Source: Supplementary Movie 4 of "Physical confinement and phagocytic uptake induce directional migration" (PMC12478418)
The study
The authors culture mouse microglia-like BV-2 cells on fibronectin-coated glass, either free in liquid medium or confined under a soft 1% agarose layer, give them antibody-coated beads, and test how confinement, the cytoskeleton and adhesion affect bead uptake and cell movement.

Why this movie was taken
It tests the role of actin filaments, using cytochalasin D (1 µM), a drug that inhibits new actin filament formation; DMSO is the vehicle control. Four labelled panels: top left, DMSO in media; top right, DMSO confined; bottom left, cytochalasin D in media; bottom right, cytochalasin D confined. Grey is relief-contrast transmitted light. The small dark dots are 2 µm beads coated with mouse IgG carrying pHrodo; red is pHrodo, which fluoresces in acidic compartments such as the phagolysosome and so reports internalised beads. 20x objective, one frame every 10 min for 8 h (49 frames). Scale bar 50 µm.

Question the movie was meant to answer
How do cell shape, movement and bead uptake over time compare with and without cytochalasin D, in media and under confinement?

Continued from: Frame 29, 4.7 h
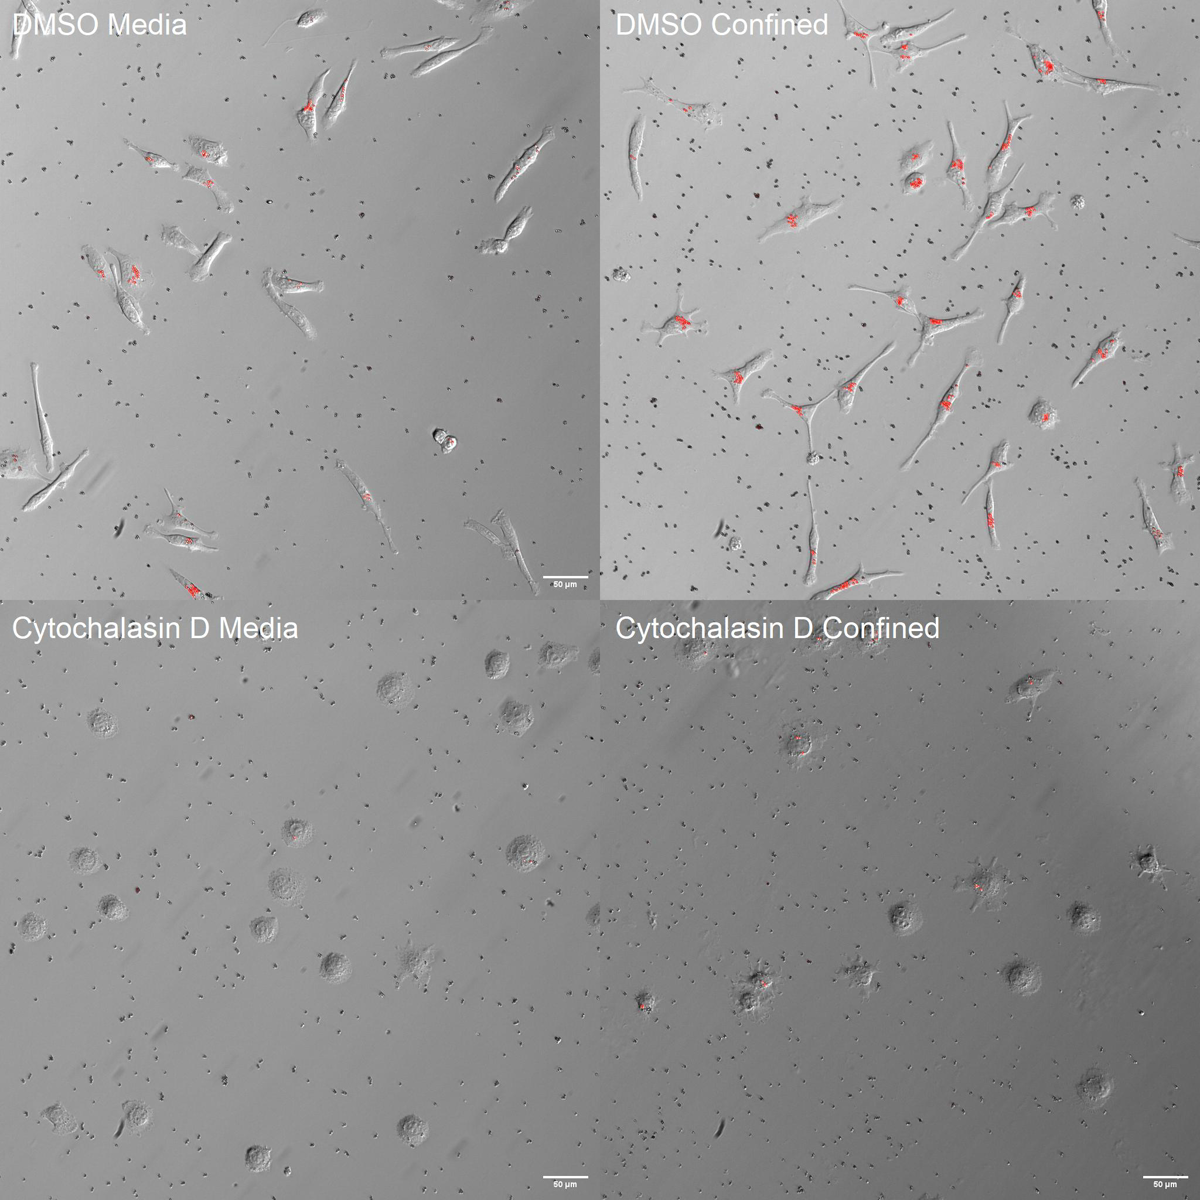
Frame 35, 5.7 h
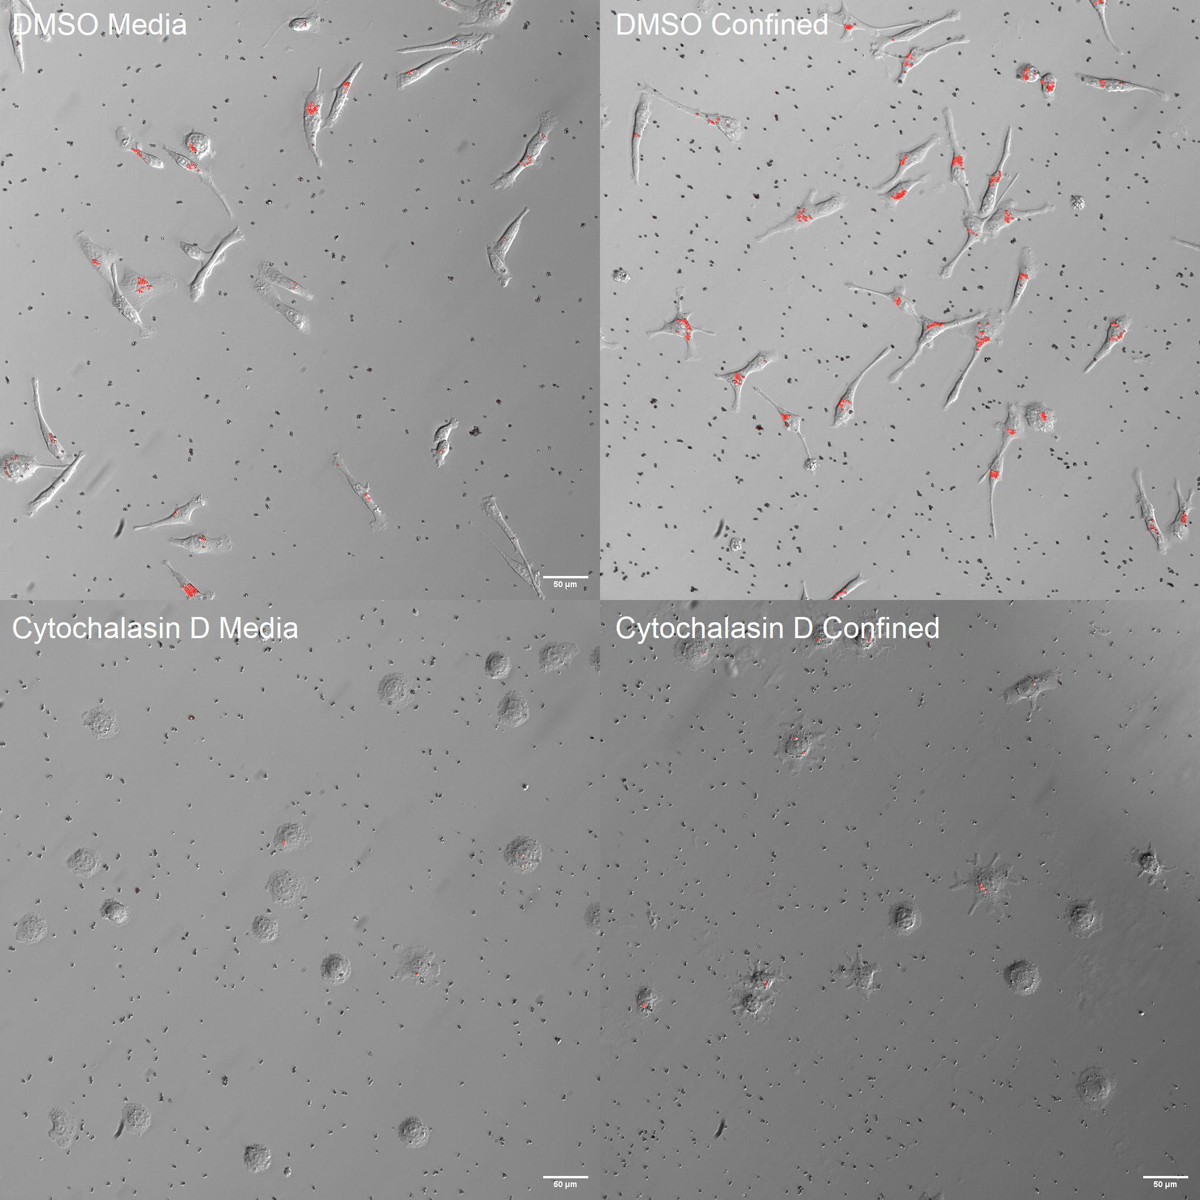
Vehicle cells again divide without giving up their cargo. Under agarose, a loaded cell rounds by 4.8 h and splits by about 5.2–5.3 h, leaving two round daughters that both carry pHrodo signal. The daughters of the previous division have become signal-bearing spindles, the second flattening by about 4.8–5.0 h and both elongating by 5.5 h, so adhesion recovers within about an hour of cleavage and polarity takes somewhat longer. A branched neighbour withdraws processes around a compact body, keeping one thin tail.

In media, the slow-to-adhere pair finally extends short protrusions from about 5.2 h, so re-adhesion was delayed rather than lost. A signal-bearing cell rounds up late, either entering mitosis or contracting, and another spindle cell at the edge of its cluster gains puncta, so uptake continues.

Treated cells stay put, but several under agarose now have longer radial spikes. In the clearest case the arms have lengthened beyond a disc-shaped body that has not shrunk, so they were pushed outward rather than left behind by retraction, probably by microtubules or residual actin under a weakened cortex. In treated media, faint signal persists within both earlier cells and appears in a third, ragged one, strengthening the case for rare uptake there.

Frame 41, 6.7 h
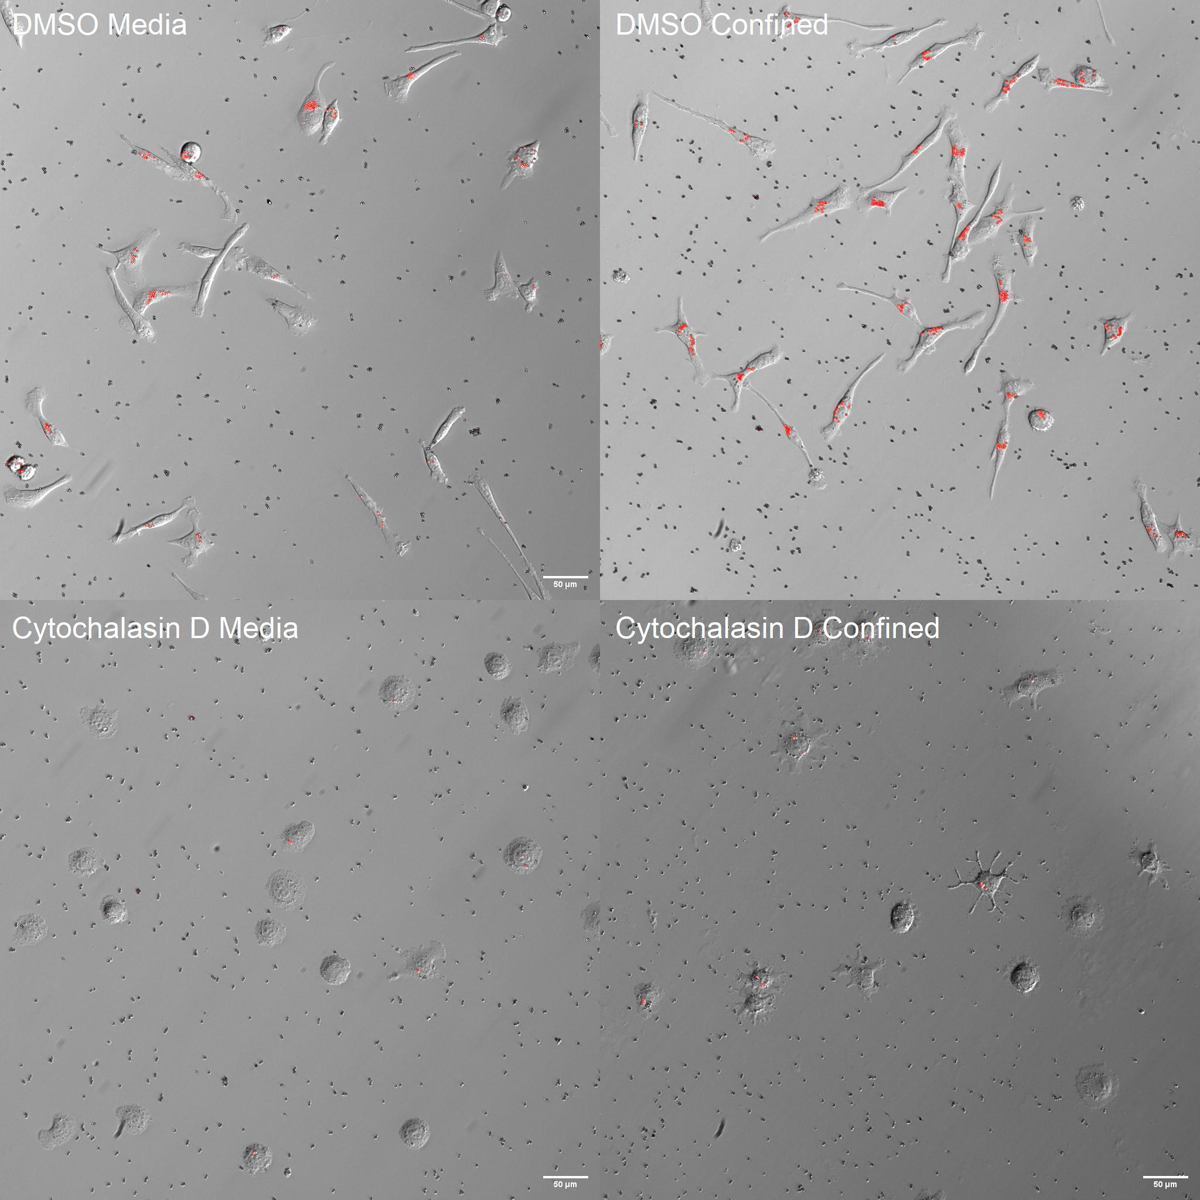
Confined treated cells show most clearly what remains when actin assembly is impaired. One signal-bearing cell, still a broad disc with radial arms at 6.2 h, contracts within about 10 min into a small body from which long, thin, branching arms radiate. The arms keep their length and attachment while the body pulls in, so they must be mechanically supported, probably by microtubules. Two round neighbours become smooth, compact spheres by 6.0–6.3 h. One shows a straight bar across its middle from about 5.8 to 6.2 h, as expected of chromosomes aligned at metaphase, so this is probably mitotic rounding; neither has split by 6.7 h. In treated media, one ragged cell lengthens to one side, and faint signal appears over one or two more cells, so any uptake remains slow.

Vehicle cells continue cycling. In media, two signal-bearing cells at the field edges become spheres by 6.0–6.2 h and split by about 6.5 h. The signal-bearing cell noted rounding earlier becomes a smooth sphere by 6.5 h, favouring mitotic entry over simple contraction. The slow-to-adhere pair has stretched into spindles. Under agarose, the latest daughters elongate with their cargo, while another loaded cell becomes a smooth sphere, probably entering mitosis.

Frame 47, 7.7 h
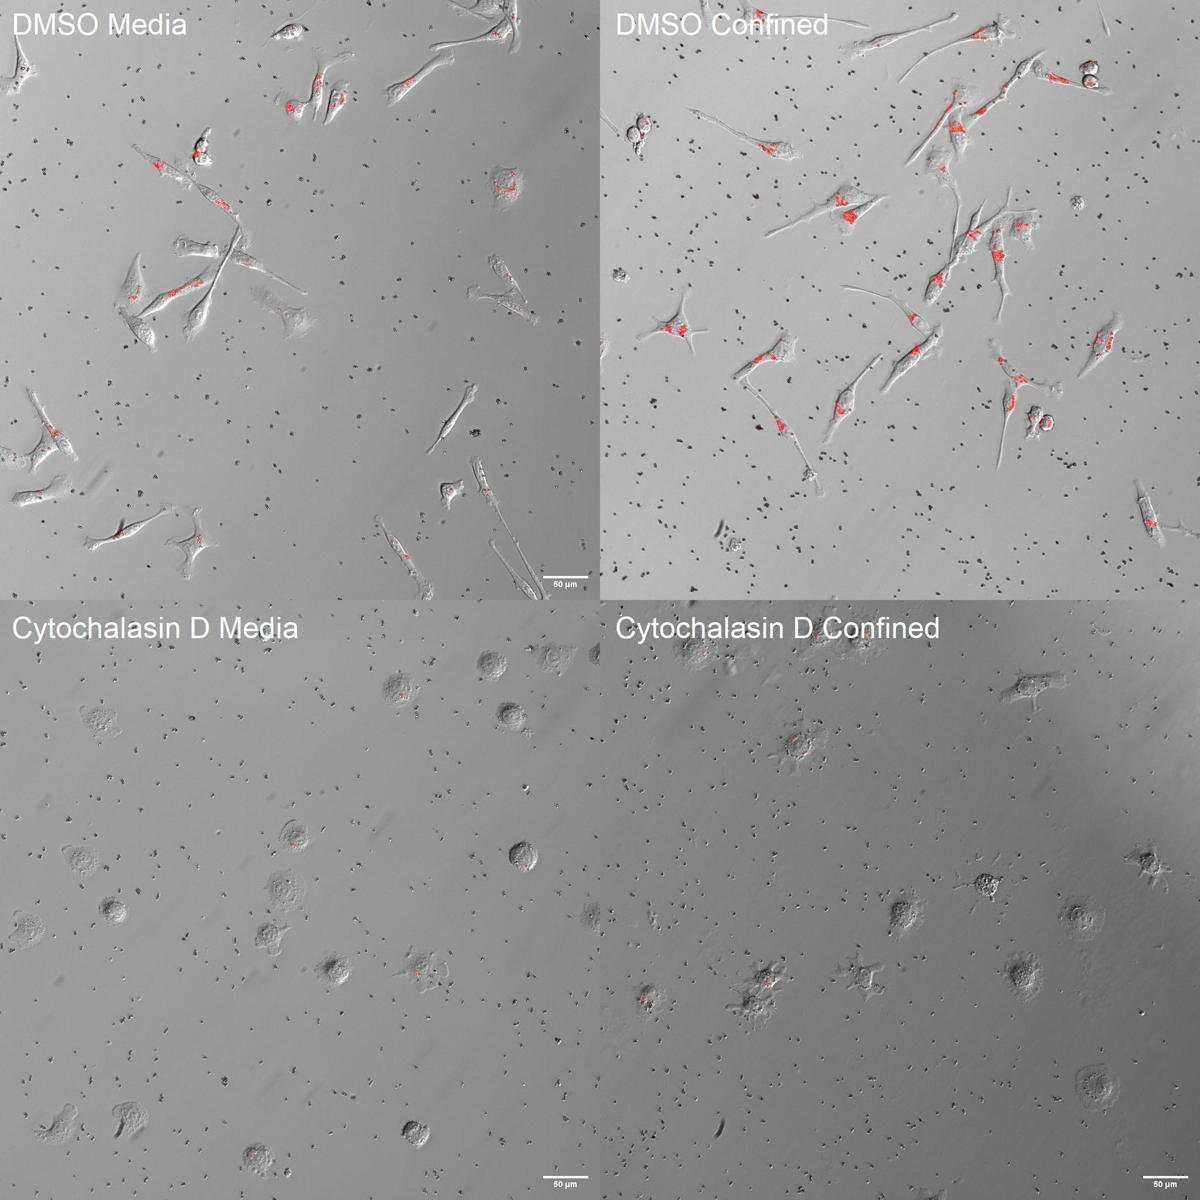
Cell division now shows most clearly what treated cells lack. In vehicle media, the smooth sphere noted earlier splits at about 7.0–7.3 h, and the most heavily loaded cell in that cluster's neighbourhood snaps from a spindle into a sphere by 6.8 h and splits by 7.2 h. Both daughters keep bright signal and re-spread by 7.7 h. One daughter of the slow-to-adhere pair contracts again at 6.8 h and stays compact, so its recovery was incomplete. Under agarose the expected sphere becomes a pair, as do two other cells, including a former spindle, with cargo in several daughters.

The two confined treated spheres flatten again by about 7.7 h with ragged edges, each as one cell; after the metaphase-like bar in one, failed cytokinesis is likely. In treated media, one cell rounds at 7.0 h, pinches into a round and a flat lobe at 7.2–7.5 h, then returns to a single cleft body by 7.7 h, probably a furrow that regressed. The related drug cytochalasin B is used for exactly this, to stop divided cells separating [PMC10171196].

The long-armed confined cell loses all pHrodo signal by 7.5 h while its arms are still in place; the body then turns round and granular, and the arms break up, leaving remnants on the glass. That order suggests death or loss of acidification rather than retraction. Treated cells still barely migrate and their signal remains sparse.

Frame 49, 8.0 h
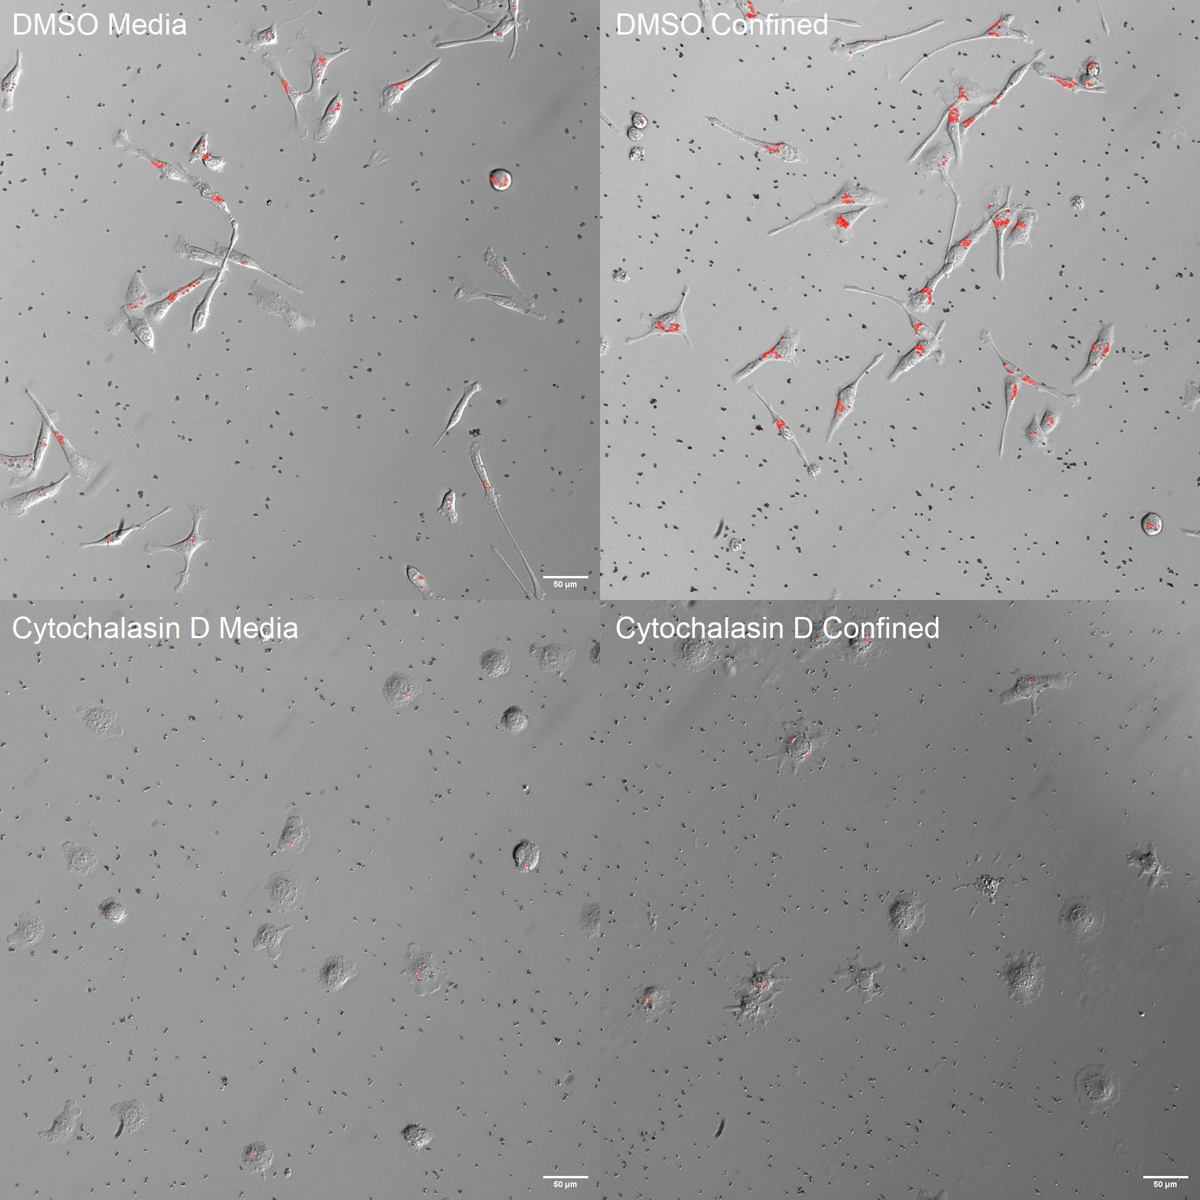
Vehicle cells end the movie still entering and leaving mitosis while loaded with beads. In media, a flattened pHrodo-bearing cell pulls in by 7.8 h and is a smooth sphere by 8.0 h; under agarose, an elongated loaded cell does the same. Both are probably entering mitosis, with rising cortical tension and weakening adhesion, but neither has split. One recent confined pair begins flattening with its cargo, while another stays round. In media, a signal-bearing spindle shortens into a compact oval, more likely ordinary contraction.

Treated cells remain in place. In media a few become lopsided or lobed, and confined cells keep their ragged edges, so residual remodelling produces no travel.

Across 8 h, vehicle cells polarise, move and accumulate cargo, earlier and more heavily under agarose, whereas treated cells stay nearly immobile with sparse signal. Actin assembly therefore appears necessary for efficient movement and uptake in both settings; confinement does not restore either, and uneven bead supply limits comparison of uptake between media and agarose.

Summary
BV-2 cells use actin assembly to push protrusions, crawl and wrap IgG-coated beads, and pHrodo brightens once a swallowed bead acidifies. Confined vehicle cells were already eating at 0 h. By 1.7 h nearly all held cargo and had changed from broad and flat to elongated or branched, and later the cargo gathered near the cell centre. Vehicle cells in media began with few settled beads and several rounded or dividing cells. Clear feeding spread among them by about 3.7 h, and many carried signal by 8 h. Vehicle cells in both settings kept dividing with cargo on board, then flattened and polarised again.

Cytochalasin D left cells mostly round and almost stationary, with typical net movement of 6–10 µm in 8 h. Faint pHrodo appeared in about five confined treated cells by 1.7 h, and plausibly inside treated cells in media from 2.7 h, reaching about six of them by 8 h, so uptake was slow but probably not abolished. Under agarose, treated cells grew fringes or spikes from about 2.7 h and more widely by 4.7 h, but none travelled. From about 6 h several treated cells rounded as if for mitosis, yet none visibly completed division.

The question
The movie answers clearly for shape and movement, and partly for uptake. Vehicle cells polarise and move in both settings, whereas treated cells stay rounded, lobed or spiky and nearly in place (compare 0.0, 4.7 and 8.0 h). Spikes are commoner in treated cells under agarose, but confinement does not restore movement. By 8 h the pHrodo-positive area is roughly ten-fold smaller with the drug in both settings. In media this is not a supply effect, because the two panels hold similar numbers of settled beads throughout. Confined vehicle cells load earlier than those in media, but they began with about ten times as many beads in view and some uptake preceded filming, so confinement cannot be separated from supply. Each condition is one field, and pHrodo cannot distinguish failed engulfment from slow acidification.

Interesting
Dividing vehicle cells keep their phagosomes, and at least two pairs shared the signal unequally, one of them about two to one. In another macrophage-like line, inert beads were divided as expected by chance alone [PMC2535564], so no sorting need be invoked. Inheritance could still make siblings differ in digestive load without differing in appetite. Tracking lineages after washing away free beads would test it.

Two confined treated cells became smooth spheres by 6.0–6.3 h, one with a metaphase-like bar, and flattened by 7.7 h as single cells. One treated cell in media pinched into two lobes at 7.2–7.5 h and then became one body again. Failed cytokinesis is the likeliest reading, though overlap or blebbing could mimic the pinch. Histone and membrane labels would show whether these cells became binucleate.

One confined treated cell pulled its body in between long, branching arms at about 6.3 h, lost all its pHrodo signal by 7.5 h, and only then rounded into a granular body while its arms broke up on the glass. The order suggests a dying cell that first lost acidity, but the cause is a guess. Tubulin imaging, nocodazole and a viability dye, with a pH-insensitive bead label, would separate these.

